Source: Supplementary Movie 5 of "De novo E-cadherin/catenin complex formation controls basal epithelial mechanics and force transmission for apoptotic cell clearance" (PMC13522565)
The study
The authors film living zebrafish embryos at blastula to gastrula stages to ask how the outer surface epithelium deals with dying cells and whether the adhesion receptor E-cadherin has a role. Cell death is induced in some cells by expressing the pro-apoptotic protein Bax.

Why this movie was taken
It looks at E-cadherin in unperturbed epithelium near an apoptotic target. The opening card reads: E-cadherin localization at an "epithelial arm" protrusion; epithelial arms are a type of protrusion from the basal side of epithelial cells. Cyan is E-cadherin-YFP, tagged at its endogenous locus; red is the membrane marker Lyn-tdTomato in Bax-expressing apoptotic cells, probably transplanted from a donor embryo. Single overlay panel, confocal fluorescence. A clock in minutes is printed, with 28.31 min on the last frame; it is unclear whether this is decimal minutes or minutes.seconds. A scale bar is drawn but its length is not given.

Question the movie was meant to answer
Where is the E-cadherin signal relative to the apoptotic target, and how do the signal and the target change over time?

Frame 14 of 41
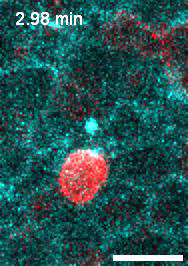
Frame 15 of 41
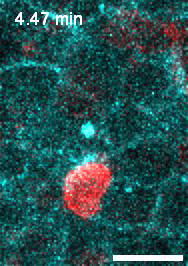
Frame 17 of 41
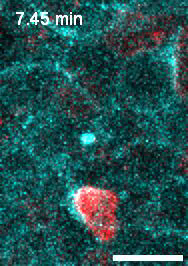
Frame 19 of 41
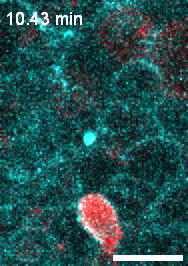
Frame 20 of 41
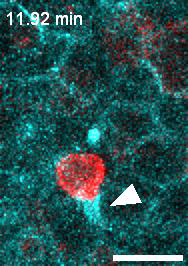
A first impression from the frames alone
The E-cadherin contact appears to travel around the corpse to its far side just before the corpse reverses. Seen: the strongest E-cadherin-YFP overlap is at one pole at 2.98-4.47 min, on the adjoining flank at 7.45, and at the rear corner of that flank at 8.94. It lies as a line along the flank toward the narrow end at 10.43, and at the opposite pole as a stalk at 11.92. The shift is mostly in one rotational direction. Known: cadherin-catenin adhesions can move with actin flow or be rebuilt at new contacts. Inference: an arm could slide around its cargo and then drive it from the other side, so the near-complete lining at 10.43 would be a stage of repositioning rather than a failed cup. The corpse could instead roll with a fixed patch, or a second arm could take over.

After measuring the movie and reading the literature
Adhesion patch changes sides on a dying cell
In one dying cell, seen reversing once, an E-cadherin patch ends up on the opposite side, but it first turns along with the cell's outline and reaches the far side only in the frame where the cell has already jumped back, so the movie does not show the adhesion travelling round and then causing the reversal.

Epithelial arms push dying cells through the early zebrafish embryo. The first reader saw an E-cadherin contact pass from the trailing pole of one dying cell, round a flank, to the opposite pole, and proposed that an arm slides round its cargo and then drives it back. Everything here concerns one target and one reversal.

Who owns the signal, whether the corpse rolls, and what lies above or below cannot be tested in this movie: there is no mosaic label, no corpse landmark and no depth. Texture registration failed on real frames.

The change of side is real. The E-cadherin angle runs 92, 102, 115, 152, 140, 178, then 286 degrees in frames 14-20, with the same course at 9 of 9 threshold settings. The rim peak passes a random-rim test in five of six frames 14-19 and in frame 20; it fails in frame 19, where the lining is diffuse.

The claimed order is not seen. In frame 19 the signal is centred on the flank at all settings. It is at the far pole only in frame 20, when the corpse has already returned 14.0 µm. Repositioning before reversal is therefore not shown.

Early on, the patch turns with the corpse: the long axis swings from 60 to 112 degrees in frames 14-18, while the patch keeps an offset of 15-39 degrees without trend. The outline is not a material landmark, so this is consistent with turning together, not proof.

At the jump the E-cadherin moves 4.9 µm against 14.0 µm for the corpse, so the corpse's own movement accounts for most of the last change of angle. This holds for that one interval. Over seven intervals a fixed position fits better in only one, or two at the top threshold. I withdraw the wider statement that the patch stays still. Two measurements favour rivals: signal outside the corpse at that site is 22 in frame 19, below the highest control box, then 104 in frame 20, which suits new recruitment or a second arm; and E-cadherin shifts in frames 18-19 while the corpse barely moves, which suits sliding.

Supplementary Fig. 1D shows the same target with arrowheads at the flank and then the lower pole, without discussing the course; its clock disagrees with the movie. E-cadherin flowing along a cell surface is known in germ cells (PMC7588466). No other opened movie offers a comparable event. What remains is a measured path in one cell, mechanism untested.

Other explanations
(a) New recruitment, or a second arm, from below pushes the corpse back: about 30 percent, raised after a check. For: signal outside the corpse in that box is 22 in frame 19 and 104 in frame 20; stalk lies behind the return movement, as in the authors' arm model. Against: lining was already near that place on the corpse edge in frames 18-19. One interval of 1.1-1.5 min cannot separate it from the main account.
(b) The contact slides round the corpse and then drives it (first reader): about 12 percent. For: drift mostly one way; 18-19 drift of ~38 deg with the corpse almost still; narrow end does not turn in frames 17-20. Against: no drift relative to the outline in frames 14-18; not at the far pole before the reversal.
(c) Depth overlap or focus change as main cause: about 8 percent. For: single 2D view, depth not stated, area varies 1139-2096 px. Against: background shows no consistent shift.
(d) tdTomato bleed-through: not the cause of the frame-20 stalk, which lies outside the red, with corpse core green only 5 levels above median; it may add to the lining in frames 14-19, where core green is 16-32.

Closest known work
PMC13522565 (source, opened): same target, E-cadherin on flank and then opposite pole in Supplementary Fig. 1D. Differs: no angle, turning or order claimed. What is left as new is only the measured course in one target.
PMC7588466 (opened): in zebrafish germ cells E-cadherin friction impedes actin flow, and E-cadherin itself undergoes retrograde flow, slower than actin. Same: a cadherin pool moving along a cell surface with actin. Differs: migrating cells touching living neighbours, no corpse, cargo or reversal.
PMC10820749 (abstract only, a check, not opened): handover of a dying cell between retinal phagocytes; differs in cells and has no E-cadherin in the abstract.
Hoijman et al. 2021 (original description of arms): not found in searches, not opened; known only through the source and peer-review file, so it may contain relevant movies.

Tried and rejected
My first reading, that the patch stays nearly still in tissue from frames 17 to 31: too wide; fixed position wins in 1 of 7 intervals (2 of 7 at the top threshold), and the box in frames 16-17 sits on the corpse. Box excess in frames 32 and 33 is marginal (30 and 23 against control maxima 29 and 20), so lasting residue is weak. Peak always at the trailing pole: offsets -38 to +64 deg in frames 14-19, so loose. Rolling from red texture: inconsistent on real frames. First segmentation and null: outline too large, null contaminated. Cup-movie rim tracking: contaminated.

